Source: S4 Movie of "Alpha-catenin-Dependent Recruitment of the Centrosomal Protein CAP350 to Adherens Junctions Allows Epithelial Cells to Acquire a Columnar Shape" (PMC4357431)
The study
The authors knock down CAP350, a microtubule-binding protein known from the centrosome, in cultured dog kidney epithelial cells (MDCKII), and test what it does in cell-cell contacts, microtubule organisation and cell shape.

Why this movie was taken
It is the knockdown half of a pair of longer recordings of a calcium-switch experiment; the companion movie shows cells with a control, point-mutated shRNA. These cells were infected with a mix of three lentiviruses carrying shRNAs against CAP350 (versions without GFP) and transfected with GFP-α-catenin (green), a fluorescent version of a protein of cadherin-based adherens junctions. Cells were kept in 4 mM EGTA for 2 h to remove calcium and disrupt cell-cell contacts, then washed and returned to complete medium. Single panel, inverted microscope, 63x objective, 37°C. Recorded for 12 h after calcium addition; the methods give 8 or 15 min between frames, and 48 frames over 12 h fits 15 min. No clock or scale bar is visible in the supplied frames.

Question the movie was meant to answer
After calcium is restored to CAP350-knockdown cells, what happens to cell-cell contacts and GFP-α-catenin over 12 h?

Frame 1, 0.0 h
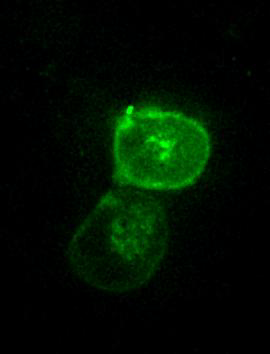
Adherens junctions hold MDCK cells together through E-cadherin, whose extracellular domains need calcium to bind cadherin on the next cell. Inside, β-catenin ties cadherin to α-catenin, which links the complex to actin. Removing calcium breaks these bonds, and the cells come apart, round up and internalise part of their cadherin. In normal MDCK cells, restoring calcium lets cadherin-catenin clusters form where membranes touch, then spread and straighten into a continuous belt as the cells flatten together. The movie asks whether cells depleted of CAP350, a microtubule-binding protein, can still complete that rebuilding.

At the start, the two expressing cells are still in the calcium-depleted state: both are rounded, and they abut without a distinct shared junction. GFP-α-catenin lines most of the cortex of the brighter cell, and its side facing the partner is no more enriched than its free edges. That cell also holds a bright central cluster, and the dimmer one a mottled patch; these are probably internalised or trafficking cadherin-catenin complexes, though overexpressed protein could contribute. The bright spot at one corner of the brighter cell may be a membrane protrusion or a remnant of contact with an unlabelled neighbour, since non-expressing cells would be invisible here.

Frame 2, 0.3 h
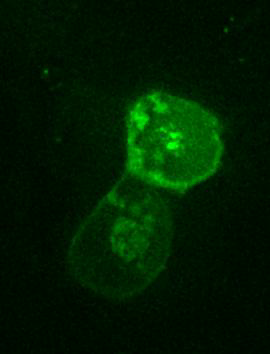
Within about 15 minutes of calcium return, the brighter cell has remodelled its cortex. GFP-α-catenin no longer forms a fairly even rim: it gathers into coarse patches along the straight side and its two corners, while the rim fades along part of the opposite, rounded edge. Calcium lets cadherins bind and cluster within minutes, so the patches may be early adhesions with unlabelled neighbours. Ruffled membrane, or complexes lying just beneath it, would look similar, and a small focus shift could exaggerate the change.

The dimmer cell now tapers up to its partner's corner, suggesting that the pair is adhering and pulling there. The border between them carries a bright band, but the brighter cell's outer flank is lined too, so this is not yet a selective junction. Its central cluster persists as separate spots, so an internal pool remains. The earlier corner spike is gone, which favours a transient protrusion. Whether CAP350 loss matters cannot be judged this early.

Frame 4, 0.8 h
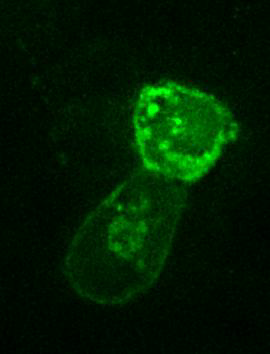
The two cells are widening their contact, but the brighter one is strengthening its whole cortex rather than a single junction. GFP-α-catenin on its partner-facing side has thickened steadily from a thin rim into a broad, ragged band. A sloping contact, with one cell leaning over the other, would look this wide, as would membrane folds or complexes gathering beneath the surface. The band also continues up the outer flank, beyond any visible partner, so cadherin binding to the labelled neighbour cannot explain all of it. The upper edge is lined again, so its earlier fading was transient or focal.

The dimmer cell has lengthened, and both its sides now run straight to its neighbour, suggesting a broader attachment under tension. The brighter cell's central spots have shrunk as its rim strengthened, which fits recycling to the surface, though a focus change could mimic it. Its flank has pushed out a small bleb-like protrusion, showing an active cortex there. No thin, straight junction has formed yet.

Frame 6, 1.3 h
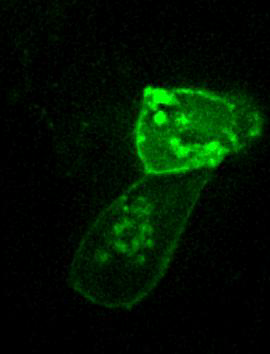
The two cells are now compacting part of their shared border into a real junction. At the end nearer the straight flank, the ragged band has resolved into a thin, nearly straight GFP-α-catenin line, and the dimmer cell has spread farther along its partner. This fits cadherin clusters merging and actomyosin pulling the contact taut. So CAP350-depleted cells can at least begin this step, though the knockdown level in each cell is unknown.

Straightening is incomplete: coarse clumps remain at the other end, either folded membrane or complexes beneath it. The brighter cell's other sides have also thinned into lines meeting at corners, and the dimmer cell's far end has become angular, so unlabelled neighbours probably touch both. The bleb-like bulge has grown into a broad protrusion, suggesting spreading.

The brighter cell's internal spots have enlarged again, which weakens my earlier suggestion that they were emptying to the surface. The dimmer cell's pool has broken into separate spots.

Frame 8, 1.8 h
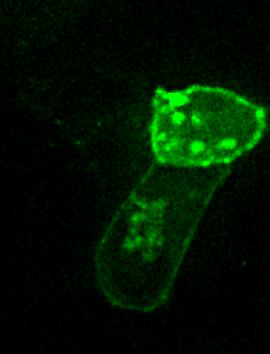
The brighter cell has converted its protrusion into part of the cell body. The GFP-α-catenin line across the protrusion's base broke up first, then a continuous rim assembled around the new outer edge, with a bright spot at its tip. This fits spreading followed by cortical reassembly, perhaps against an unlabelled neighbour.

The shared border is now lined along its whole length, because the coarse clumps at its outer end have separated into rounded spots inside the cell. Much of that ragged band was therefore probably complexes beneath the membrane, internalised or awaiting delivery, rather than junction. The border itself has not kept tightening: the thin line seen earlier is broader and beaded again, and no brighter than the cell's other sides, so the junction is continuous but immature.

The dimmer cell has narrowed while staying attached across a broad front, and its internal spots have drawn into a tighter cluster. Its far end has rounded again, which weakens my inference of a neighbour there.

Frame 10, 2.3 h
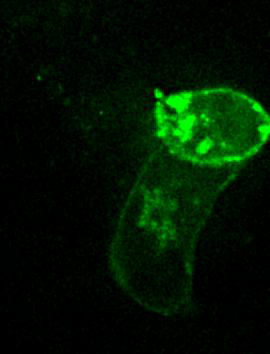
The shared junction is remodelling instead of maturing. Over half an hour the border has bowed toward the dimmer cell and its angular corner at the straight flank has rounded off. GFP-α-catenin there, where the first thin line formed, is now faint and diffuse, while the opposite end has thickened into a smooth band. The early straightening therefore did not last, although a tilted contact could also look diffuse.

The brighter cell's straight flank has broken into clumps, and several nearby internal spots have merged into a coarse mass beside it. This could be complexes removed from that membrane, or vesicles gathering by microtubule- or actin-based transport. A very faint patch with its own outer edge lies just beyond this flank, so a weakly expressing neighbour probably touches it and some clumps may belong to that contact. The bead left at the corner suggests membrane still anchored as the cell shifts the other way.

The dimmer cell has bent and flared along the border's stronger end, so it remains attached, probably under uneven pull. Its internal pool has become a finer network lying nearer the contact, without visible enrichment at the border.

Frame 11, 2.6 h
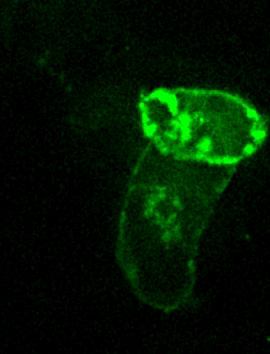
The brighter cell is pushing its straight flank outward again while the stronger end of the shared junction tightens. The flank now reaches past the place where the corner bead sat, and its clumps have joined into a more continuous rim. This argues against my reading of the bead as an anchor left by a cell shifting away. The corner mass has opened into a thick arc around a rounded region poor in GFP-α-catenin. That region could be a new lobe with old cortex behind it, as in the earlier protrusion, or a large vacuole; one optical plane cannot separate them.

The border has lost much of its bow: its stronger end is now a straight, bright band meeting the dimmer cell's edge at a sharp corner, consistent with local cadherin clustering under tension. The other end stays beaded, so maturation is uneven. Large internal clumps persist, and patches along the outer rounded edge are more distinct. The dimmer cell has partly unbent, its internal pool still dispersed.

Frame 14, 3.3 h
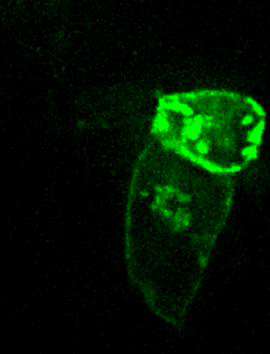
The pair is rebuilding its shared junction along more of its length, while the brighter cell contracts from its straight flank. GFP-α-catenin, smooth only at the stronger end before, now forms a nearly continuous band extending into the beaded half, which fits merging cadherin clusters. The border sagged toward the dimmer cell as this happened and the sharp corner became a curve, so the band gained continuity without straightening, probably because tension across it is uneven.

The flank's outward push did not last: it has drawn in while the opposite edge barely moved, and the GFP-poor pocket shrank between thick patches. A withdrawing lobe would do this, but a shrinking vacuole remains possible. The outer edge has become more angular, its patches broadening along the cortex and one spot separating inward, so catenin is also concentrating away from the shared border.

The dimmer cell has straightened, and its rounded far end tapered to a point late in the interval, suggesting local attachment and pull. Its internal pool persists.

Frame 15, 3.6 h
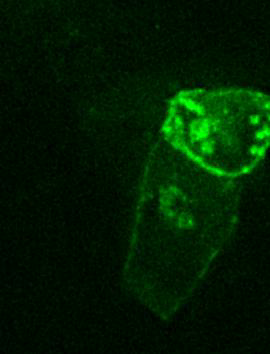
The pair keeps its shared junction, now a continuous but still curved GFP-α-catenin line. Both cells look dimmer over a raised background, so the thinner line and weaker signal probably reflect a change in imaging rather than loss of protein. The border remains bowed toward the dimmer cell, so continuity still has not brought straightening.

With less saturation, the brighter cell's outer patches resolve into separate spots, several lying just inside its rim. This weakens my suggestion that catenin was broadening along that cortex: much of it is probably in submembrane complexes or vesicles. At the straight flank, a thin rim now stands apart from a thick bar running inward from the corner, which fits folded or old cortex better than a simple vacuole, though neither is settled. The large central clumps persist.

The dimmer cell has changed shape most clearly: its far end is now two straight edges meeting at a point, with a second corner on one side. Attachment to unlabelled neighbours or substrate probably pulls it out there.

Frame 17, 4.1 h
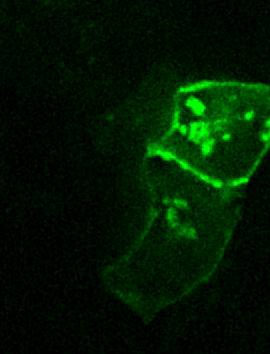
The pair has now pulled its shared border taut: the continuous but sagging GFP-α-catenin arc has become two nearly straight, bright segments meeting at an angle. The brighter cell first extended its corner beside the dimmer cell, where signal was diffuse, lengthening the contact; the border straightened mainly afterwards. This fits spreading followed by cadherin clustering and actomyosin tension, so these cells can still straighten a junction at 4 h. A dim gap at the angle shows that the belt is not uniform, or that another, unlabelled cell meets the pair there.

The brighter cell has turned polygonal, and its flank bends inward at a bright vertex, favouring pull from neighbours. The thick bar near its upper corner has detached into an isolated clump, so it was more likely an internal accumulation than continuous folded cortex as I suggested. Large clumps remain despite junction tightening.

The dimmer cell's side has bowed inward while its far corner extended, probably under anchored tension.

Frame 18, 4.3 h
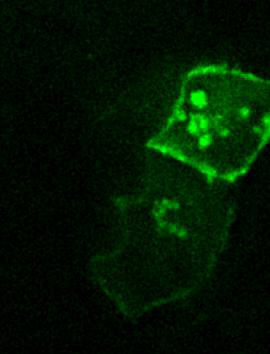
The brighter cell holds its newly straightened border while the dimmer cell reshapes behind it. The GFP-α-catenin line stays nearly straight and the dim gap at its angle has almost filled, so clusters have probably merged or spread across it. A short spur there points toward the dimmer cell, perhaps a membrane tether. The band is slightly broader and softer, which a tilted contact or small focus shift could explain. The inward bend in the flank has mostly flattened, so any pull there was short-lived.

The dimmer cell has pushed out a new corner on its side, with a concave edge between it and the older corner, suggesting two anchored points with contractile cortex between them. Its rim can no longer be traced up to its partner's corner. It may be partly withdrawing, but faint diffuse signal still bridges the space, so detachment is not shown.

The internal clumps persist, one rounding up and the central one dividing into separate bodies, while the dimmer cell's pool forms an arc of spots. Junction assembly has not emptied either store.

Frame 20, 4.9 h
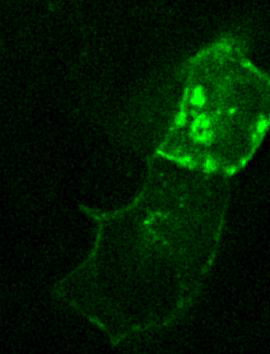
The pair is losing the even junction it had pulled taut. The shared border first became broader and ragged, then broke into a short, thin line at one corner and separate GFP-α-catenin clumps with dim gaps, while shortening somewhat. Clusters are probably being pulled apart or internalised as the two cells extend in opposite directions, although a tilting contact could contribute. The brighter cell has pushed its edge opposite the partner outward, where a sharp rim has become a diffuse fringe, as expected of spreading, ruffling membrane.

The dimmer cell's sides can now be traced up to its partner, which argues against my suggestion that it was withdrawing. It has lengthened away from the contact, and its side corner has become a spike between two concave arcs, strengthening the case for anchored points under contractile tension.

Its internal pool has faded into fine, scattered spots, perhaps dispersing without visibly enriching the junction. The brighter cell's central bodies have instead regrouped into a ring-like cluster.

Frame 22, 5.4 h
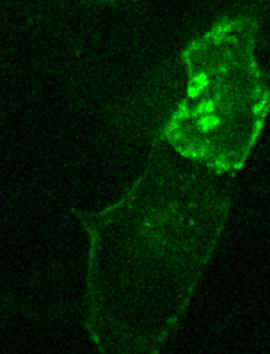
The pair stays attached but is losing its compact junction again as both cells elongate along their common axis. The clumps first rejoined into an uneven but continuous GFP-α-catenin line, so the earlier break was partly reversible. That line then spread into a broad, granular zone on the brighter cell's side, and its sharp corner rounded. Cadherin-catenin clusters are probably dispersing or being internalised there, although a sloping, overlapping contact would also look broad.

The brighter cell has drawn its upper body into a narrower extension, its tip now grainy and patchy, consistent with ruffling membrane. Its flank has pinched inward until the rim meets a large internal clump, and the ring-like cluster has split into separate bodies, so neither store is a stable structure.

The dimmer cell has stretched beyond the field of view and straightened its outer edge, losing the older side corner while keeping the spike. That anchorage was therefore temporary. Its internal pool is almost diffuse, with no matching gain at the border.

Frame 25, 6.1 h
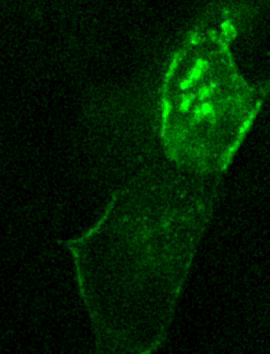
The pair is losing its organised shared junction, while the brighter cell keeps strong cortex along its sides. At the border, the granular GFP-α-catenin zone first thinned to a weak line, then blurred into diffuse signal no brighter than the cytoplasm. Cadherin-catenin clusters have probably dispersed or been internalised, although a sloping overlap would also spread the signal. The two flanks instead carry bright lines almost three times the border's intensity, so a general loss of protein or focus is unlikely. The faint neighbour beyond the straight flank now has a clear outer edge, so that line is probably a junction with it; the other flank has no labelled partner.

The flank's pinch has bulged back out, separating the rim from the internal clumps, which persist as elongated bodies. The edge opposite the partner has become concave and left bright clumps at its tip, suggesting withdrawal between anchored points.

The dimmer cell's spike has shifted away from its partner, and its concave rim now ends short of the partner's corner. Faint signal still spans the gap, so the cells may be overlapping rather than detached. Its far edge has come back into view as a curve, so the earlier elongation has partly reversed.

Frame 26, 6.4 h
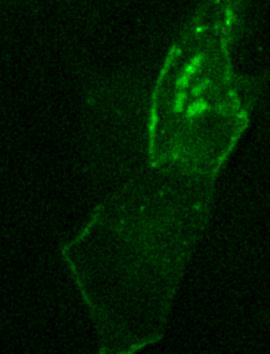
The brighter cell is rebuilding cortex along its sides, while the shared junction recovers only slightly. Its straight flank now carries a continuous GFP-α-catenin line down to a sharp, beaded corner at the contact, where the signal had been diffuse. From there a faint, broken band crosses toward the other flank, so the pair probably stayed attached. It hardly rises above the cytoplasm and is weaker than either flank line. Because the straight flank faces the faint neighbour, the cell can probably keep a linear junction with one partner while the contact with the other stays poor, unless a sloping contact hides it.

The cell has also stretched away from its partner beyond the field of view, so the withdrawal I inferred at that end was at most brief. Its other side has folded inward above a bright corner, perhaps local retraction or ruffling. The elongated internal bodies persist.

The dimmer cell's concave edges have straightened, its spike has become a blunt corner and its far edge a taut line, consistent with tension between anchored points. Its internal pool is now almost diffuse.

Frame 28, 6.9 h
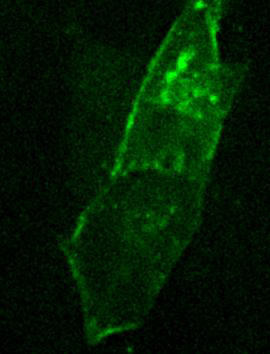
The pair is rebuilding its shared junction, but as separate clusters rather than a belt. GFP-α-catenin first returned to the faint border as a row of spots, which then brightened and partly joined, with short finger-like extensions into the brighter cell and a weak stretch near the flank opposite the straight one. Cadherin clusters are probably reforming on a folded or sloping contact, although submembrane vesicles could look similar. The dimmer cell's edge now runs up to its partner's corner, so the earlier gap more likely reflected faint or overlapping membrane than detachment.

The brighter cell's straight flank has become one long, taut line, still smoother than the border. Its other side has lost its bright corner and extends a faint, thin sheet, probably spreading lamella. Its elongated internal bodies have broken into smaller spots and a network, so the store is reorganising, not emptying.

The dimmer cell has drawn in its far end, and some internal spots have regrouped, so its pool was not fully dispersed.

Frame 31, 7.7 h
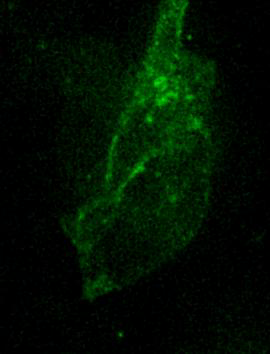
The pair is merging part of its beaded border into a line again, while that contact swings oblique and stays incomplete. The GFP-α-catenin spots first broke apart, then joined into a thin band beside the straight flank; toward the other flank the signal stays diffuse. Cadherin clusters are probably coalescing at one end while the cells overlap at the other, where the dimmer cell's rounded side now bulges up along its partner. The flank line ends just short of the band, so the corner they shared has opened or is bridged by faint membrane.

The brighter cell has narrowed to a stalk away from its partner, and the upper part of its long flank line has become granular, so that smooth cortex was not stable either. Its internal bodies have fragmented, one now ring-like.

The dimmer cell has shortened steadily, its taut far edge collapsing into a diffuse corner patch, suggesting released tension. Both cells look fainter, so some of these losses may reflect focus or bleaching.

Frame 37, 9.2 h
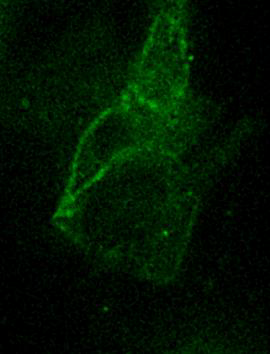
The pair has extended its shared junction, as a lobe at the brighter cell's corner spreads along the partner. GFP-α-catenin first lengthened into a nearly straight band, while the old flank line dissolved into diffuse signal and clumps. A small lobe then grew from that corner, gained a rim as it widened, and now ends in a sharp vertex with the border at the dimmer cell's side corner. This fits protrusion followed by cadherin clustering and cortical tension. The lobe's interior is much dimmer than the brighter cell's body and close to the faint neighbour outside the rim, so it may be a thin part of the brighter cell or a wedge of another cell; the rim's continuity with the flank favours the first.

For a time the line reached the opposite flank, but that end has since bowed and blurred, so the gain there has not held. The brighter cell's internal bodies have dwindled to a few spots; delivery to the rim is possible, but bleaching or focus could also explain it.

The dimmer cell has withdrawn its old far corner and extended another, while its outer side has straightened, suggesting shifting anchorage. A GFP-poor oval, probably its nucleus, is visible inside it.

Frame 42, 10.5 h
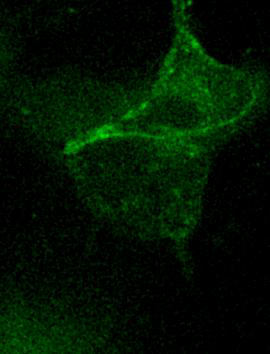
The pair has rebuilt its shared junction into its longest, smoothest line so far, as the brighter cell swaps its lobe for spreading on the opposite side. The border first broke into two GFP-α-catenin segments with a gap between them, then rejoined as a wavy band sagging toward the dimmer cell and finally flattened. This order fits cadherin clusters merging before tension draws the contact taut. The far end, blurred at 9.2 h, is lined again, but the line continues beyond the dimmer cell, so that stretch is free cortex or touches an unlabelled neighbour.

The lobe did not last: it narrowed until its rim lay almost against the border, leaving a thick bright corner that is probably stacked membrane rather than selective recruitment. A GFP-poor oval now stands out beside the junction, probably the brighter cell's nucleus; it is about three times the area of the pocket seen at 2.6 h, so that pocket was probably something else. The large internal spots have mostly gone.

The dimmer cell has shortened and trails a thin tail, consistent with retraction from an anchored point. Its own GFP-poor oval, seen until about 9.7 h, can no longer be made out, although its partner's is sharp. Thickening of the cell could hide it, or the nuclear boundary may have broken down for mitosis.

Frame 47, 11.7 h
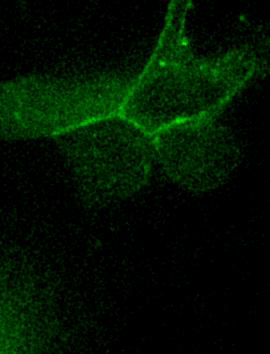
Near the end of the recording, the cells form their sharpest linear junctions so far, and the faint cell that had lain beside the brighter one's flank now joins the shared contact. As the brighter cell's narrow lobe lost its distinct outline, this neighbour came to border the dimmer cell directly. Straight GFP-α-catenin lines now meet at a three-way vertex, as expected of adhesions under balanced tension. Much of this sharpening came in the last 15 minutes, so refocusing may contribute. The thick corner I called stacked membrane at 10.5 h may have included contact with this cell.

The dimmer cell lost its tail and compacted by 11.2 h, still without a visible nuclear oval, then within about 15 minutes widened and notched into two rounded lobes. The shared border kinks into a V at the cleft, with spots along it. Cytokinesis fits this sequence and speed; in other epithelia, a furrow draws neighbouring junctions inward. A deeply indented cell or an overlapping one remains possible without a DNA marker.

So these presumed CAP350-depleted cells can form linear junctions, but after repeated breakdown; whether that instability is due to the knockdown needs the control.

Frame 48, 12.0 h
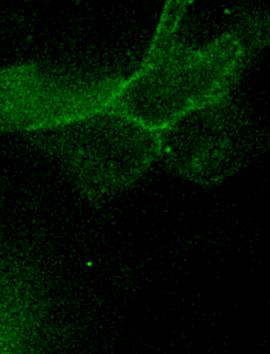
The dimmer cell's two lobes now look more like separate cells. A GFP-α-catenin line runs from the kink in the shared border down the left lobe's edge in the cleft, with a bright spot beside it. The left lobe has become angular and the right one flatter-edged, with its signal gathered into a central granular patch. Daughters respreading after cytokinesis and starting a new contact would look like this, which strengthens that reading. A DNA marker is still needed, because two overlapping cells remain possible.

The sharp junctions at 11.7 h have not fully held. The three-way vertex has smeared into a broad convergence, the V has flattened, and the brighter cell's border over the right lobe is wider and grainier. Local loosening or a tilted contact would do this, and slight defocus may add to it.

At 12 h, these presumed CAP350-depleted cells remain attached through continuous but uneven junctions that are still remodelling, without a stable, uniform belt. The control must show whether this differs from normal.

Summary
Calcium lets E-cadherins on neighbouring cells bind; α-catenin then links their clusters to actin, whose tension can straighten contacts into a belt. At 0 h, two rounded, presumed CAP350-depleted cells abutted without a selective junction, and both held internal GFP-α-catenin. Within 15 minutes the brighter cell's cortex became patchy, and by 1.3 h part of the shared border was a thin line. By 2.3 h that stretch was diffuse and large internal clumps had gathered. The border was taut at 4.1–4.3 h, fragmented at 4.9 h, and no brighter than cytoplasm by 6.1 h, while the brighter cell's flanks, one facing a weakly labelled neighbour, kept clear lines. Spots returned by 6.9 h and joined into a long line by 10.5 h, as the large clumps mostly disappeared. Straight lines with the faint neighbour peaked at 11.7 h, and the dimmer cell formed two lobes. At 12 h the contacts were continuous but uneven and still remodelling.

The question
Partly. After calcium returns, these cells rebuild GFP-α-catenin contacts but do not keep a stable, uniform belt over 12 h. The border starts without selective enrichment (0 h), is uneven beside large internal clumps (2.3 h), becomes nearly straight (4.3 h), is only beaded after breaking down (6.9 h), and ends continuous but uneven (12.0 h). So linear contacts can form, but repeatedly loosen. In the companion control movie (S3), a pair that was equally mobile kept a continuous shared line throughout the 12 h, so the breakdown here fits a knockdown effect. That is one pair against one: the control pair already had a lined contact at 0 h, knockdown and expression in each cell are unknown, and tilted contacts, focus and bleaching complicate the reading.

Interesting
1. At 6.1 h the brighter cell's flank lines were almost three times as bright as the shared border. The straight flank faced a weakly labelled neighbour, so one cell may have kept a linear junction with one partner while losing it with another. The fault may therefore be local to some contacts. Confidence is moderate, because the border may slope and the other flank's partner, if any, is unseen. Three-dimensional imaging with a membrane marker in all cells, plus E-cadherin, would test this.

2. Large internal GFP-α-catenin bodies grew by 2.3 h, repeatedly split and regrouped, and mostly vanished by 10.5 h; the control pair showed none comparable. They could be trafficking cadherin complexes or overexpression aggregates. The changes are clear; their identity is not. Endosome markers, surface-labelled E-cadherin and endogenous α-catenin staining would distinguish these, and photoconversion would show whether they supply the junction.

3. The dimmer cell lost its visible nuclear oval by 10.5 h, compacted, and became two lobes between 11.2 and 11.5 h, with the shared border later kinked at the cleft and a line forming between them. This is probably division within a remodelling contact. Confidence is moderate, since overlapping cells remain possible; DNA and myosin II markers would decide.

